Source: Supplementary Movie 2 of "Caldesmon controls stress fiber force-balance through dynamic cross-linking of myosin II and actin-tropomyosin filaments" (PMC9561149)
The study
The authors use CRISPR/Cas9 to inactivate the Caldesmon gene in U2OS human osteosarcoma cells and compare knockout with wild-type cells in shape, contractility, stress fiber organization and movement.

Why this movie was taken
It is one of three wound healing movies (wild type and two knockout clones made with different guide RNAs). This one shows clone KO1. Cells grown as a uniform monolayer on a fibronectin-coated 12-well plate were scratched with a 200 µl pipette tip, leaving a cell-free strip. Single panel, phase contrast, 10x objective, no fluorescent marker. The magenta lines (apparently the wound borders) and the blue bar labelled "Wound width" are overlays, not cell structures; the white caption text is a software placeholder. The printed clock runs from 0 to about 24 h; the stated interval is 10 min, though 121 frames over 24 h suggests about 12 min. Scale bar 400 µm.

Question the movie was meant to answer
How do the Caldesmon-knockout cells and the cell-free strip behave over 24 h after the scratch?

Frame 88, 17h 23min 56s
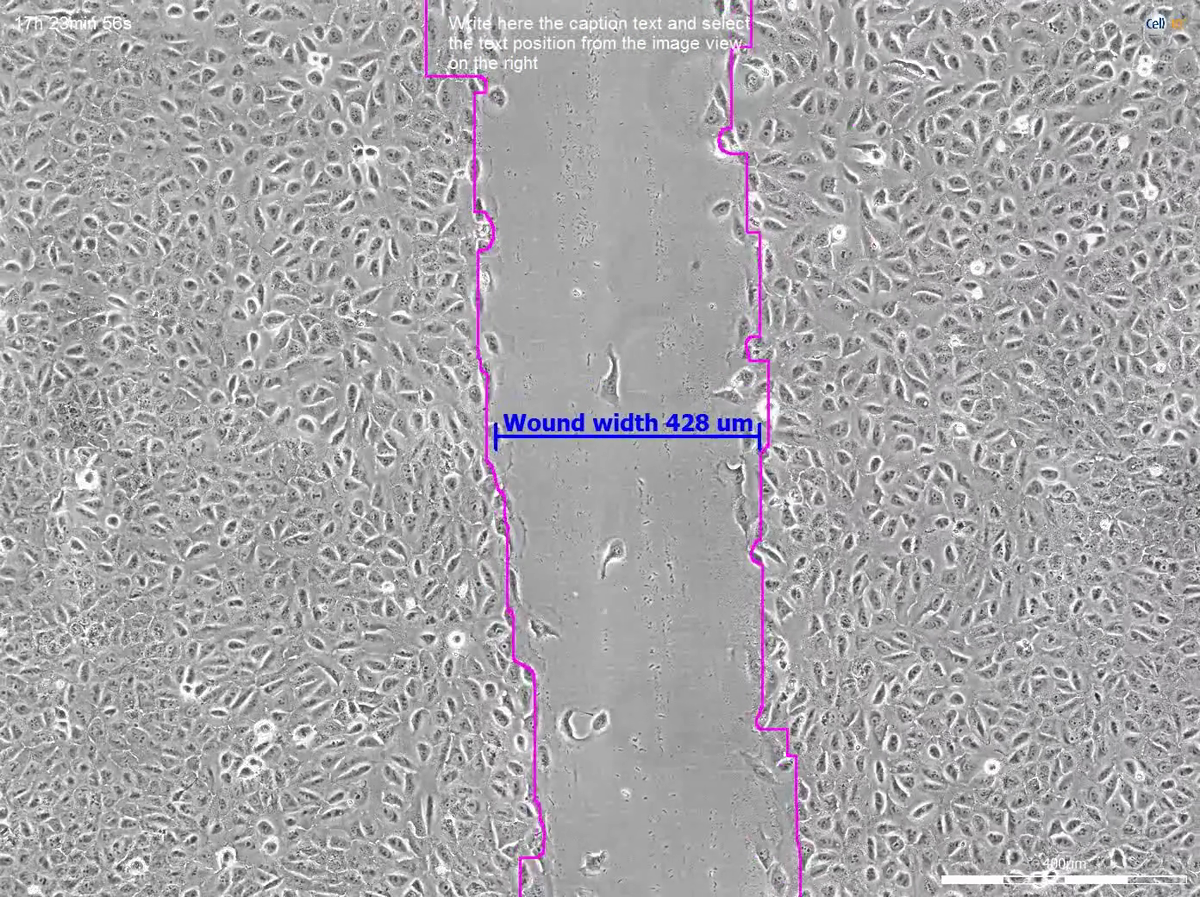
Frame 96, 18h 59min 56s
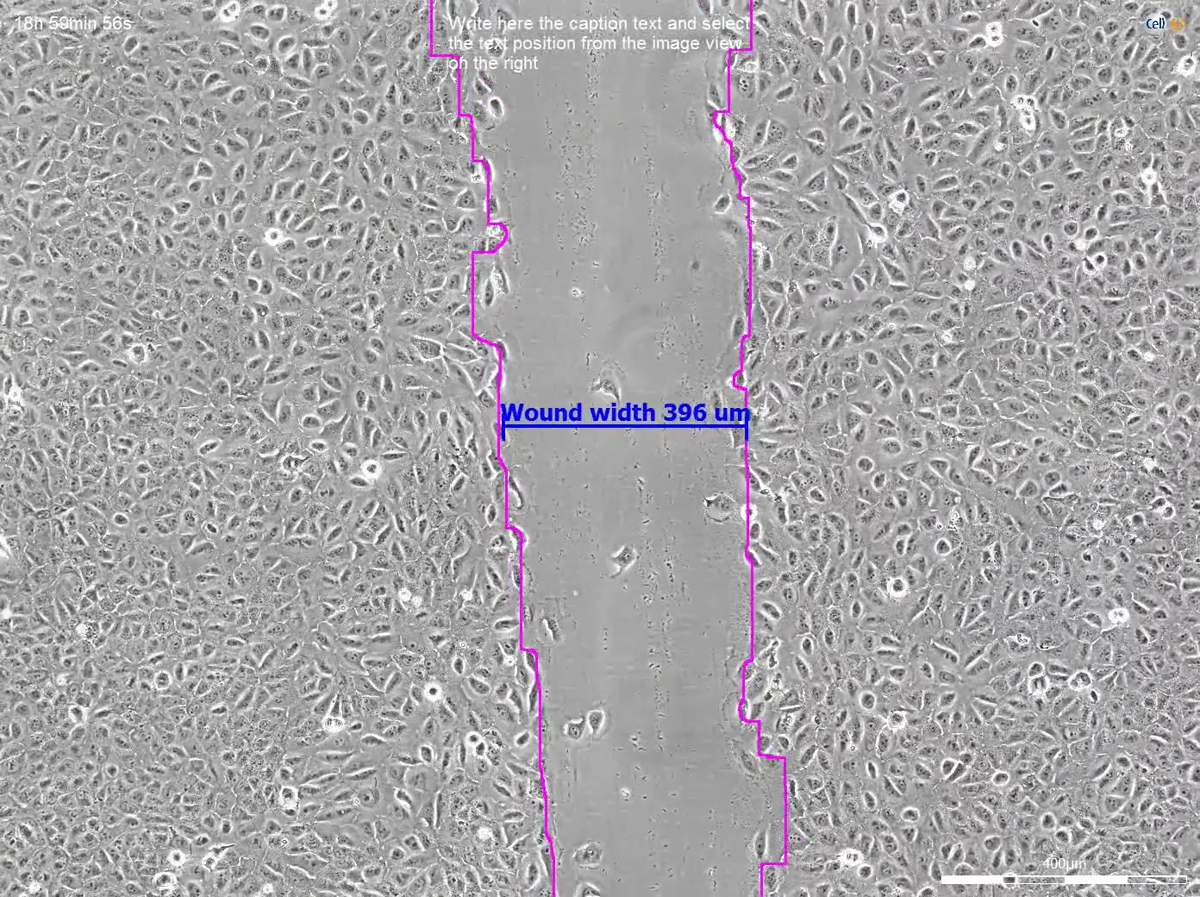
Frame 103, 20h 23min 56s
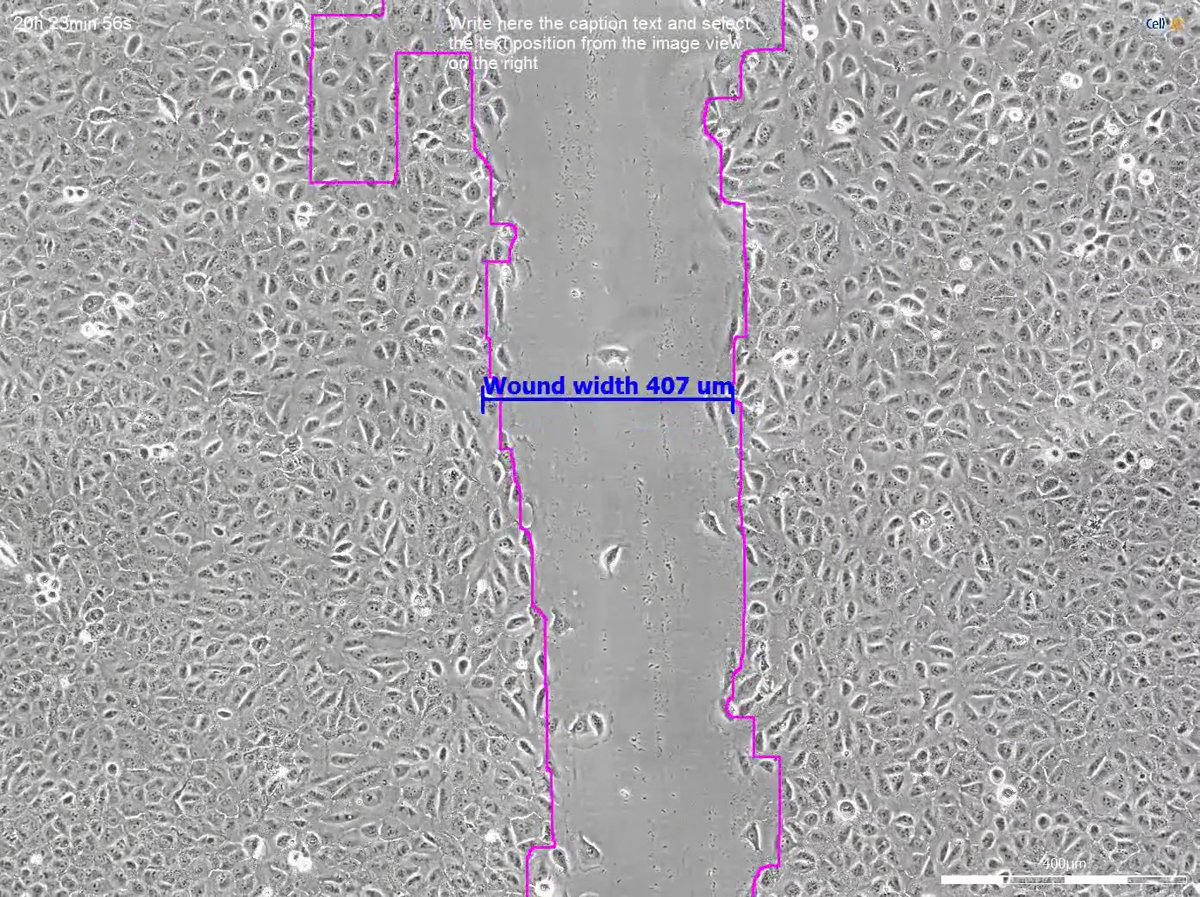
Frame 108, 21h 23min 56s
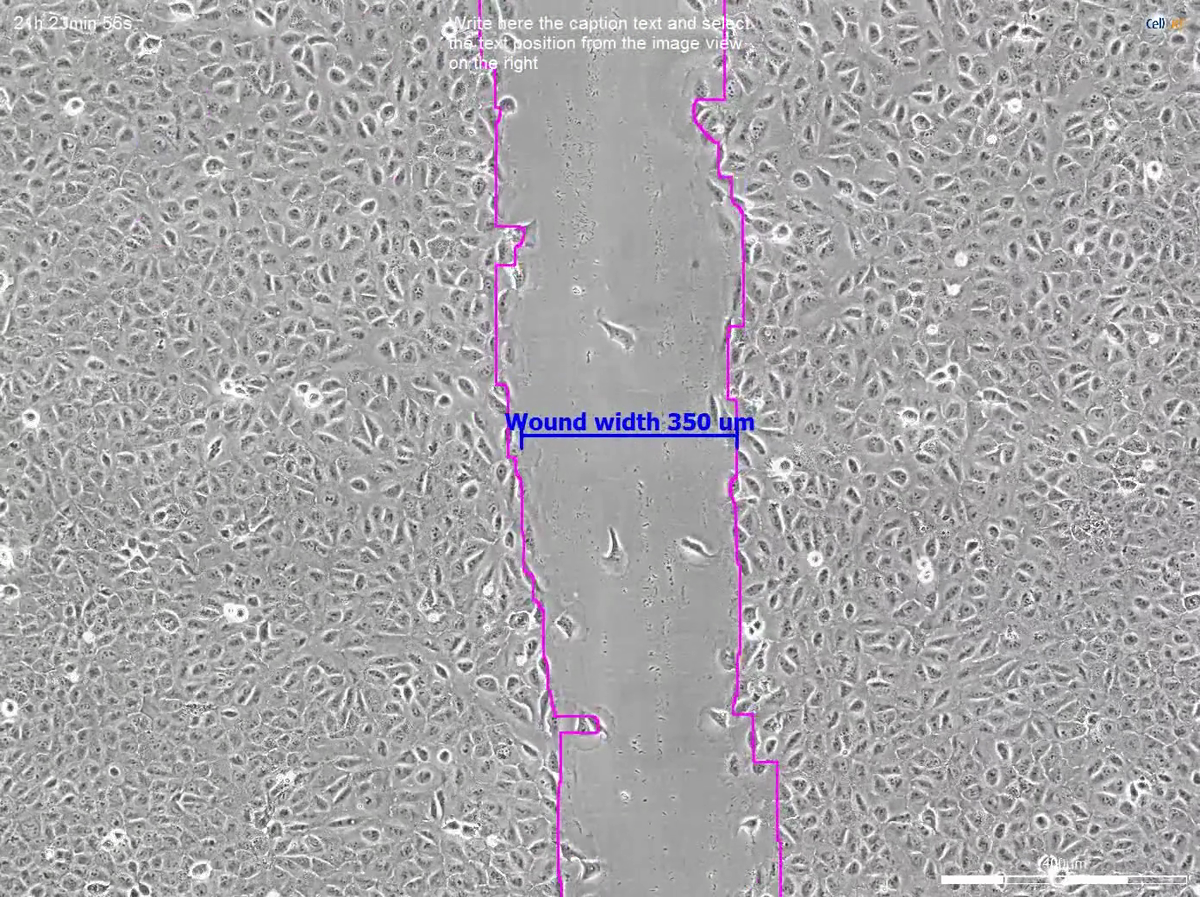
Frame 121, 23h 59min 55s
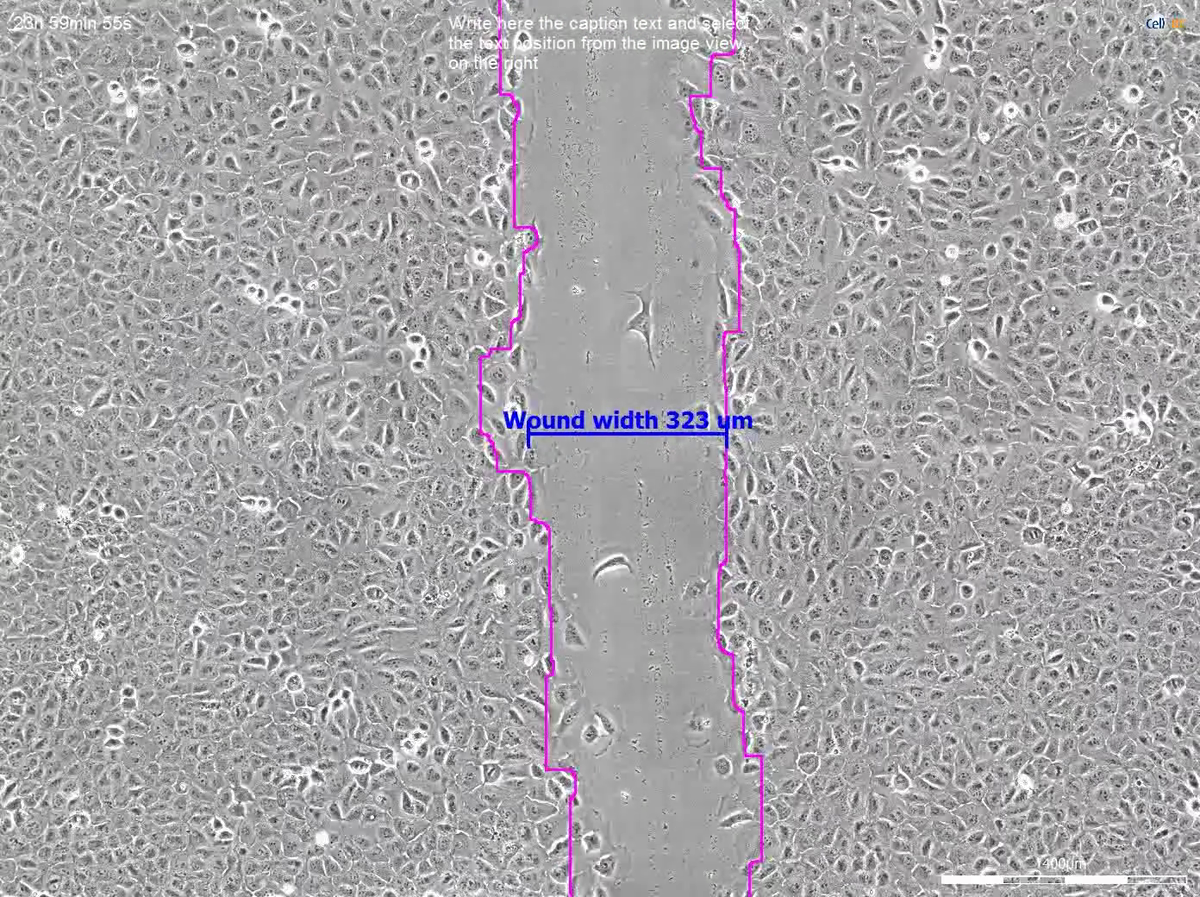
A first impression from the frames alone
A stranded knockout cell changes shape, then runs along the strip several times faster than either sheet edge. Seen in frames: the cell stays near one place through about frame 93. It is a spindle with a long thin process in frames 88-90. By frames 93-103 it has lost that process and become a broad fan. From about frame 93 to 110 it shifts roughly 100 µm along the strip (contact-sheet estimate, about 30 µm/h), in the direction the process had pointed. It slows again once branched (frames 114-121). Each sheet edge then advances at only about 7-10 µm/h. Inference: a single cell can still crawl fast when the sheets are slowest, so exhausted medium or a general loss of traction is a weaker explanation for slow closure. What limits closure may be persistence, polarity or coupling in the sheet. Retraction of a process is known to trigger new protrusion in other cells, so the shape switch may start the run. This is one cell.

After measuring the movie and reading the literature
Stray knockout cell outpaces edges, but ordinarily
One lone Caldesmon-knockout cell in the scratch crawled about 100 µm in 3.4 h, roughly four times faster than the sheet edges at that time, but it had made a similar run hours earlier, and over the whole day it travelled no farther than an edge did.

One knockout cell, stranded in the scratch, was said to sit still, change shape and then outrun the sheets. Of six stranded knockout cells followed in two movies, only this one ran fast; four of the others were in touching pairs. No test here reaches cause: there are no markers, and run statistics for free cells of each genotype are missing.

The run is real. Between frames 93 and 110 the cell moves about 104 µm along the strip, 32 µm/h net, while plate debris shifts only a few pixels. Each edge advances about 8 µm/h, and 0 of 741 tracked patches near the margin exceeds 15.4 µm/h. The same matcher follows the lone cell. A thin process in frames 88-90 is gone at 91, a lamella appears by 92-94, and the cell is a fan by about 97.

The prelude is wrong. The cell had already travelled about 112 µm the same way in frames 63-84, at about 27 µm/h (start read by eye behind the label), then backed up 24 µm. In that run a forward process was kept and a rear one lost at about 68-69. So loss of the forward process precedes 1 of 2 runs. Loss of some process accompanies both, but at least two other losses, in this cell and its sister, led to no fast run. Nor did it stop at 110; it went sideways until 114.

From about frame 18 to the end its net speed, about 12 µm/h, equals mean edge advance, 11.7. 'Several times faster' holds for chosen windows.

In the wild-type movie one freed cell moved at about 25 µm/h along the strip (by eye). The KO2 pair and a KO1 pair drifted only some 65-70 µm in about a day (by eye). Fast running is therefore neither limited to knockouts nor typical of stranded knockout cells.

The source, the nearest paper opened, plots single KO1 cells at about 18 µm/h with points in the high 30s, and wild type at about 31. Our cell is above the KO1 mean but within that spread, with the caution that tracking noise, 1.8 px per step on still debris, inflates its path speed. Fibroblast stop-and-go movement with abrupt tail retraction is described elsewhere (abstract only).

What survives is modest: at 18-22 h one cell could still crawl fast, which argues against severe medium exhaustion or loss of traction. What limits sheet closure remains untested.

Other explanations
1. Process loss triggers the run (about 10%). For: retraction at frames 90-91, lamella by 92-94, fast displacement from about 94-95; in the broad form (any process) a rear process was also lost at about 68-69 in the earlier run, so 2 of 2 runs include a loss. Against: in the narrow form (loss of the process pointing in the direction of the run) it fits 1 of 2 runs; at least two losses had no fast run after them, this cell at about frames 52-58 and its sister at 108-114. Whether the earlier run had begun before frame 68 is hidden by the label.
2. Drift, stitching or debris motion (under 2%): excluded for net displacement.
3. Choice of a fast window exaggerates the contrast (near certain as a contributor): best 17-frame window 32.0, median 18.6 µm/h. The median is still above the sheet.
4. Guidance along scratch marks (about 20% as a contributor, not exclusive): movement is mostly along the strip, where debris rows lie; not tested.
5. Knockout-specific behaviour (under 5%): a wild-type freed cell moved at about 25 µm/h along the strip, but that is 1 cell read by eye, so a genotype difference in frequency cannot be excluded.

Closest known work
Nearest paper opened: PMC9561149 (the source). Same: U2OS knockout and wild-type single-cell speeds and wound closure. Differs: no stranded cells, no shape switching. What is left as new is one cell's shape sequence, n = 1.
PMC5863766 (opened, but only reference-list passages were returned; opening of the abstract seen): argues that rear retraction as well as front protrusion could start migration; guidance cues, not spontaneous.
PMC10881163 (not opened, abstract): fibroblasts migrate discontinuously with transient protrusions and abrupt tail retractions.
PMC11696792 (not opened, abstract): single and collective migration separately affected by NHSL3 knockout.
No paper on retraction-induced protrusion was read in full; that link rests on established knowledge (Dunn and Zicha 1995 appears in the reference list).

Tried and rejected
Automated tracking of the sister failed after frame 79; its positions were read from gridded, drift-corrected frames. Automated upper-cell positions in frames 53-75 sit on the visible process tip because the label hides the body; replaced by eye readings. The printed wild-type starting width was not used because the right magenta line lies inside the gap. Patch tracking with a match score above 0.45 could have excluded deforming fast cells, since the lone cell itself scores 0.30; repeated at 0.20 and 0.28 with the same result. Not tested: medium exhaustion, guidance, wild-type and KO2 cells by automated tracking.

